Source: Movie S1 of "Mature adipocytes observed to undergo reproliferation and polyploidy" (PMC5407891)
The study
The authors use real-time phase-contrast microscopy to follow lipid droplets and cell behaviour in mouse 3T3-L1 pre-adipocytes induced to become adipocytes, and compare the images with conventional lipid stains.

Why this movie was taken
It follows lipid droplets in live, unstained 3T3-L1 cells during differentiation. Cells were induced after confluence with insulin, dexamethasone and methylisobutylxanthine; the day of induction for this movie is not stated. There is no fluorescent marker: phase contrast separates lipid droplets from other cell structures by refractive index. Single grey-scale panel, 10x phase objective, cells kept at 37 °C with 5% CO2. The methods give one image every 5 s for 20 min; the green clock printed in the frames runs from about 6:18:17 PM to 6:38:27 PM. Some images may be repeated in the file. Red arrows are drawn over two droplet-containing cells; the paper does not explain them. No scale bar is shown.

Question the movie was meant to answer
What, if anything, do the lipid droplets in living differentiating cells do over about 20 min?

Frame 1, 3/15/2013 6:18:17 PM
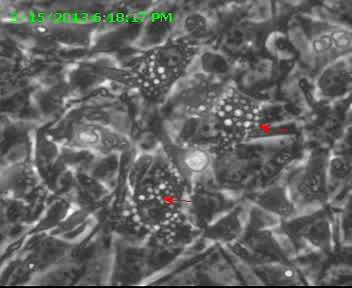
This monolayer of 3T3-L1 cells is partway through becoming fat, and its cells are not in step: three carry dense clusters of lipid droplets, while most neighbours remain flat, angular or elongated with few or none. From other work, dexamethasone and methylisobutylxanthine induce the early C/EBP factors, and with insulin they lead to PPARγ and C/EBPα, which switch on triglyceride synthesis and storage. Droplets bud from the endoplasmic reticulum as a neutral-lipid core under a phospholipid monolayer coated with proteins such as perilipins. They grow by local synthesis, lipid transfer or fusion, shrink by lipolysis, and can travel along microtubules.

The loaded cells are still multilocular, holding many separate droplets of mixed size, as expected of differentiating 3T3-L1 cells. The refractile lipid makes the larger droplets shine; the smaller, darker granules among them may be small or out-of-focus droplets, or other organelles. In the uppermost cell, droplets lie beside a smoother area that is probably the nucleus. The much larger bright sphere between the two arrowed cells could be a rounded or dying cell rather than a droplet.

One frame cannot show dynamics. Twenty minutes should reveal transport, contacts or fusion, but is probably short for substantial growth by synthesis.

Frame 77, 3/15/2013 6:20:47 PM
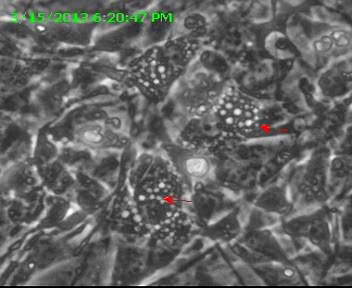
The loaded cells are rearranging their lipid stores locally rather than visibly enlarging them. In the uppermost and upper arrowed cells, the larger droplets keep a recognisable pattern while spacing and smaller neighbours shift, so the cytoplasm is holding them loosely rather than fixing them. Cytoskeletal transport, cytoplasmic flow and cell-shape change could all contribute. I see no convincing fusion; droplets touching or overlapping in projection would look similar, and slightly sharper focus probably reveals some of the extra small granules.

The clearest new activity is in the pale cell left of the centre, where a curved, dark-edged projection begins to rise late in the interval and becomes a distinct loop by 6:20:47. This is probably an actin-driven ruffle or a membrane bleb, though phase contrast cannot tell which.

The large sphere drifts toward the lower arrowed cell and goes from round to blunt-sided. A free lipid droplet should stay round under surface tension, so this favours a loosely attached rounded or dying cell.

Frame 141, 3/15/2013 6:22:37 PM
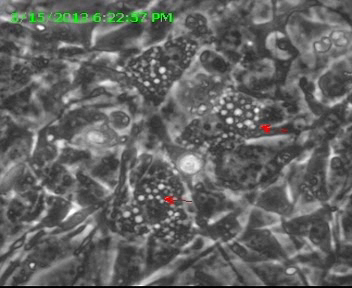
The pale cell left of the centre turns its small projection into a rounded, dark-edged swelling. It widens quickly over roughly the first minute, then only slowly to the printed clock's 6:22:57, without retracting. That smooth, balloon-like filling now favours a membrane bleb over a ruffle. In other cells, blebs form where membrane loses its hold on the actin cortex and internal pressure pushes cytoplasm outward; a new cortex then halts expansion and can pull the bleb back. Whether this one reflects stress, death or normal surface activity is still open.

The loaded cells keep their larger droplets as separate, recognisable neighbours, with small positional shifts and no clear fusion or growth, so their lipid stores seem stable over these two minutes while smaller granules jostle between them.

The large sphere continues toward the lower arrowed cell, its outline and internal texture changing before it looks round again. Its changing, non-uniform interior still fits a rounded or dying cell better than lipid, although focus could contribute.

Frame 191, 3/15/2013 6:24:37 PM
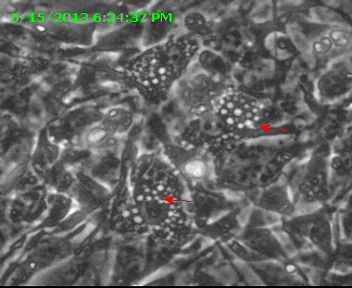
The pale cell left of the centre is remodelling its surface on several sides at once. Its pointed lower-right extension pulls back between 6:23:07 and 6:23:37, while a small refractile body appears at its upper edge by 6:23:27. That body reaches the rounded swelling by 6:23:57, then nearly stops. The swelling loses its round outline and broadens into a lobe that looks continuous with the cell, although overlap could mimic this. This weakens my simple-bleb reading: an expanding bleb should stay smooth, so actin-driven protrusion with actomyosin contraction probably contributes. The small body could be a vesicle, a second bleb or a folded edge.

The large sphere reverses its drift, moving away from the lower arrowed cell after about 6:23:57, and ends irregular with a patchy interior. Active blebbing or passive rocking of a rounded or dying cell would fit.

The loaded cells still show only small droplet shifts, without clear fusion or growth, so surface remodelling nearby has not visibly disturbed their lipid stores.

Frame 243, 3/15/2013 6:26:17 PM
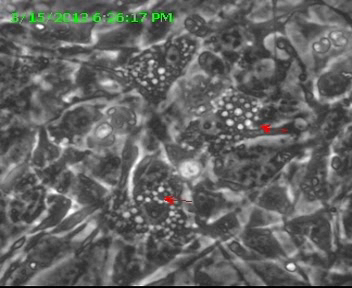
The pale cell left of the centre is shifting bodily toward the uppermost cell while it remodels its margins. Between 6:24:37 and 6:26:17 its bright body moves by roughly half its own length, far more than in the previous two minutes, toward the older lobe, which persists with an uneven edge. This suggests a motile cell whose contents follow its leading lobe, although rolling or pulling by a neighbour would look similar. On the opposite side, the knob left by the extension that pulled back earlier widens into a smooth, thin-edged swelling by about 6:25:37, then changes little. A fast filling and stall brings blebbing back into favour there, probably where the cortex gives way under actomyosin pressure. The bright body also becomes more compact and sharply outlined, so contraction probably accompanies the movement; this alone cannot exclude stress.

The large sphere holds its place until about 6:25:37, then moves back toward the lower arrowed cell and rounds up. This back-and-forth suggests a loosely tethered cell.

In the uppermost cell, droplets shift around a nucleus that now shows a probable nucleolus. Some droplets touch or overlap, but I see no clear fusion or growth; slightly different focus may explain the extra bright granules.

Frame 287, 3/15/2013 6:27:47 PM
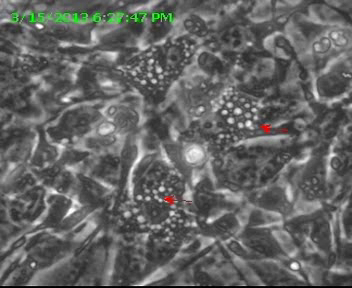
The large sphere, probably a rounded or dying cell, moves in steps. It leaves the lower arrowed cell between about 6:26:27 and 6:26:57, pauses, then shifts sideways toward the upper arrowed cell by 6:27:37. A thin edge curves around and below it during the pause, and its departure exposes more of a flat cell beneath, so it probably rests on or is tethered to that neighbour. Pulling by attachments, its own blebbing, or medium flow could each drive the steps.

The pale cell's second swelling loses its full, round outline and shrinks to a flatter, darker-edged remnant, while the bright body lengthens. Partial retraction fits a bleb whose cortex has re-formed, and it weakens my idea that the body was progressively rounding up.

More small granules show above the main droplet cluster in the lower arrowed cell. Transport into that region is possible, but a focus shift is likely, since similar granules sharpen in the uppermost cell. Larger droplets remain separate, without clear fusion or growth.

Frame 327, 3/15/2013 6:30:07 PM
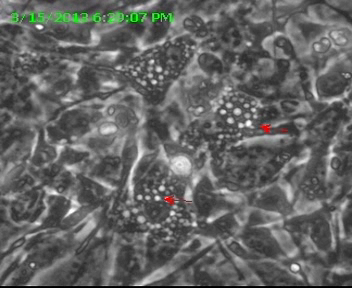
Two small lipid droplets in the lower arrowed cell, just beside the arrow tip, become one. They have been drawing together and are touching but distinct at 6:28:17; at 6:28:27 a single, brighter, slightly egg-shaped droplet sits midway between their former positions. It rounds up by 6:29:07, which is the time printed on this last frame. It is roughly a fifth wider than the larger partner, about what pooling both volumes predicts, and neighbouring droplets do not change with it. This is best read as fusion: once the two phospholipid monolayers join, surface tension pulls the merged triglyceride core into a sphere. Other 3T3-L1 work found such merging rare without chemical triggers, with membranes joining within 10 s and cores usually rounding within about 100 s [PMC3009727]. Slow lipid transfer from one droplet to the other fits this abrupt change less well; one droplet sliding beneath the other cannot be fully excluded. Elsewhere the larger droplets remain recognisable.

The large sphere moves back toward the lower arrowed cell, with most of the travel over by about 6:28:37, its interior changing as it moves.

The pale cell's second swelling loses its hooked rim to a thin line from about 6:28:27, supporting bleb retraction, while its broader lobe persists with a folded interior. Above it, a knob-like fold advances along a dark-edged process that was already there and reaches the uppermost cell's border by 6:28:57, suggesting actin-driven extension.

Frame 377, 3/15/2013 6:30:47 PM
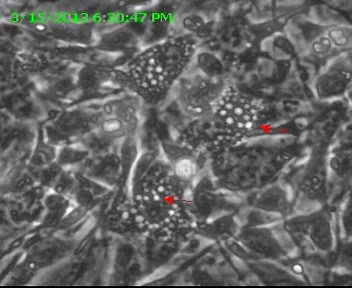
The pale cell left of the centre carries its bright body forward into the base of its broad lobe while the folds inside that lobe come undone. At 6:29:07 on the printed clock the lobe holds a clear folded disc. The disc's outline breaks up by about 6:29:57, and by 6:30:47 small curls remain inside a greyer sheet whose outer margin has not drawn back. Membrane is therefore probably being unfolded and redistributed within the lobe rather than withdrawn, though some loss of outline could be focus. The small ring-shaped body beside it persists. A body advancing behind a standing margin suits a crawling cell better than a dying one, but does not prove it.

The lower arrowed cell's newly merged droplet stays single and round, as expected after fusion. In the upper arrowed cell, a small droplet pressed against the large one nearest the arrow fades between about 6:29:17 and 6:30:07. Absorption into its neighbour is possible, by fusion or gradual lipid transfer, but it fades without an abrupt step, so slipping beneath or out of focus is just as likely. Other larger droplets remain separate.

The large sphere jitters against the lower arrowed cell, then makes a small step away from the pale cell after 6:30:27, its interior becoming more mottled; this still fits a tethered rounded or dying cell.

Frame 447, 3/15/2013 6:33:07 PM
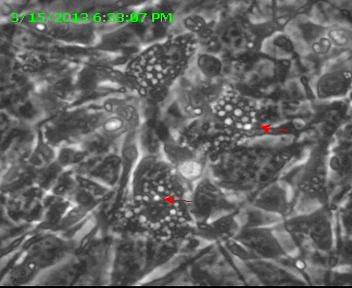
The uppermost cell is reshuffling its multilocular store more than in most earlier intervals. Its larger droplets shift relative to one another and look more tightly packed by 6:33:07, while dark-rimmed granules become visible along its tapering lower flank. Cytoskeletal transport or contraction of the cell body could crowd them, but sharper granules in the lower arrowed cell suggest that focus contributes. Touching droplets remain distinguishable, so this is not convincing fusion. The upper arrowed cell largely keeps its droplet pattern, and the lower arrowed cell's merged droplet stays single.

The pale cell becomes quieter: its bright body nearly stops by about 6:32, its small ring-shaped body persists, and the curls within its lobe gather into a clearer folded loop behind an outer margin that stays in place. The cell has paused rather than retreated, although improved focus could exaggerate the loop.

The large sphere steps away from the lower arrowed cell by about 6:31:57, broadens by 6:32:17 and ends slightly angular. Changing shape with little net travel still fits a tethered rounded or dying cell.

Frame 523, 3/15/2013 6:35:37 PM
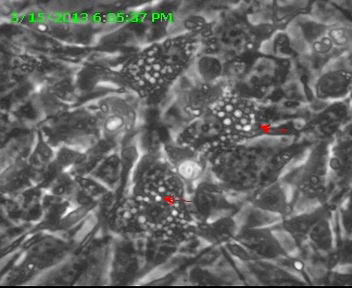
The pale cell left of the centre smooths its folded lobe while its outer margin eases inward. The folded loop thins and shifts toward that margin through about 6:34:17, and by 6:34:47 a smoother, crescent-shaped lobe curves around the bright body, with a small granule near its lower rim. The folds therefore disappear without the edge being pushed outward: slack membrane was probably taken up or flattened as actomyosin drew the margin in slightly, and sharper focus may exaggerate the rim. An intact, mobile margin weakens the case that the cell is simply dying, without excluding stress.

In the uppermost cell, droplets crowd and re-space, especially near the pointed end facing the pale cell. Some look elongated where neighbours touch or overlap, but I see no convincing fusion. Small granules return above the lower arrowed cell's main cluster and a probable nucleus clears beside the upper arrowed cell's droplets, again fitting a focus shift. The lower arrowed cell's merged droplet remains single, and other larger droplets show no clear growth or loss.

The large sphere only jitters, ending rounder with a ring-like interior, which still fits a rounded cell better than lipid.

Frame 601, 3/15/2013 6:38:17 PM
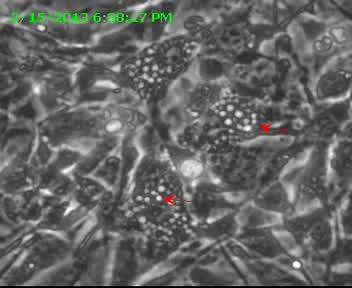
The pale cell left of the centre folds its lobe again and pushes its tip forward. Its smooth crescent begins to draw up around 6:36:27 and by 6:36:57 is a compact cap beside the bright body. Folds deepen inside it through 6:37:47 and break into separate curled loops by 6:38:17, while its tip advances by roughly half the bright body's length toward the gap below the uppermost cell. Folding with outward advance suggests an actin-driven ruffle, with contraction crumpling slack membrane, more than a simple bleb. The bright body stays nearly still meanwhile, so the edge moves ahead of the cell's contents. Repeated folding and smoothing point to a cell still turning over its surface, though stress remains possible.

The large sphere loses its ring-like interior and shifts slightly away from the lower arrowed cell, still fitting a tethered rounded cell.

Droplets in the uppermost cell keep re-spacing, while the upper arrowed cell's larger droplets hold their pattern. The fainter small granules at the end are probably image softening, not lipolysis. Over these 20 minutes the loaded cells mainly jostle their stores locally, with one likely fusion in the lower arrowed cell and no clear synthesis or loss of lipid.

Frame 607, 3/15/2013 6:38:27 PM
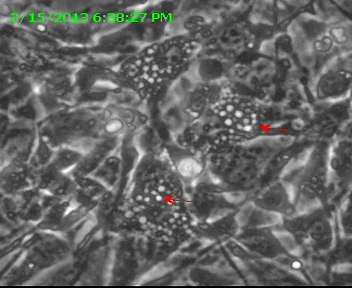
The cells barely change in these last ten seconds, too short for appreciable lipid synthesis or breakdown to show. The small granules above the lower arrowed cell's main cluster become distinct again, together with edges across the monolayer. So their fading in the last frame was indeed image softening, not lipolysis, and their return is not new droplet formation. Larger droplets in all three loaded cells keep their neighbours, without visible fusion.

The pale cell left of the centre still carries its curled folds and pointed tip beside the bright body, now more crisply outlined but not measurably advanced. The membrane is therefore folded rather than breaking apart, which fits a ruffle better than fragmentation of a dying cell, although stress remains possible. The large sphere makes at most a slight shift back toward the lower arrowed cell, within its usual jitter, and its mottled interior still fits a tethered rounded cell rather than lipid.

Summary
This 3T3-L1 monolayer is differentiating unevenly. Three cells hold many separate lipid droplets, while most neighbours hold few or none. From other work, PPARγ and C/EBPα drive triglyceride storage in ER-derived droplets, which can be transported, fuse or shrink by lipolysis. Between 6:18:17 and 6:38:27 PM the loaded cells mainly shift droplets locally, and the uppermost cell re-spaces and crowds its droplets, most clearly from about 6:29:07 to the end. One discrete event stands out: beside the arrow tip in the lower arrowed cell, two touching droplets at 6:28:17 are a single larger one at 6:28:27, which rounds up and stays single to the end. Small granules appear and fade together with focus, so they are poor evidence of lipid synthesis or breakdown.

The pale cell left of the centre is more active. It fills a swelling by 6:22:57 and a second by 6:25:37, and flattens the second from about 6:27. Its bright body travels toward the uppermost cell, fastest between 6:24:37 and 6:26:17. Its broad lobe unfolds (6:30:47), smooths (6:34:47) and folds again with an advancing tip (6:36:57 onward). The large sphere, probably a rounded or dying cell, rocks beside the lower arrowed cell as if tethered.

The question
Answered in part. Over 20 minutes most droplets move and re-space but remain separate, and one pair very probably fuses; the 6:28:17 and 6:28:27 images show it best. The merged droplet lies between the two former positions, is about as large as pooling both predicts, and neither partner reappears. Published criteria for fusion likewise require a persistent, rounding single droplet [PMC3009727]. A small droplet against the large one nearest the upper arrow also fades between about 6:29:17 and 6:30:07, but without a clear step. No synthesis or loss of lipid is evident. More droplets shine in the uppermost cell at the end, but crowding, cell-shape change or focus could explain this. The printed clock advances in 10 s steps, so the merging itself is not resolved; overlap and low magnification could hide other small fusions. The movie cannot identify what moves or fuses the droplets, and 20 minutes is too short to judge growth by synthesis.

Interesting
1. The lower arrowed cell's pair fuses within 10 s, although 3T3-L1 adipocytes imaged elsewhere showed no fusion without chemical triggers [PMC3009727]. CIDEC-dependent transfer from a smaller to a larger droplet takes minutes in HeLa cells [PMC9989828], so an abrupt merger favours monolayer fusion. Confidence is high that two droplets become one in projection, moderate for true fusion. Fast confocal z-stacks with a neutral-lipid dye and labelled perilipin would test it.

2. The pale cell's bright body travels nearly two of its own lengths toward the uppermost cell until about 6:32, then nearly stops, with folding lobes on its forward side. It may be a motile cell crawling over the monolayer, which would make stress or death less likely. Confidence is moderate: net travel is clear, crawling is not. Membrane and actin reporters, a viability dye, and ROCK or Arp2/3 inhibition would test this.

3. Droplets rearrange somewhat more in the uppermost cell than in the upper arrowed cell. Cytoskeletal anchoring or contractility may differ with differentiation state. Confidence is low: the measured difference is small and focus contributes. Droplets could be tracked in z-stacks with labelled perilipin, with nocodazole or latrunculin added.

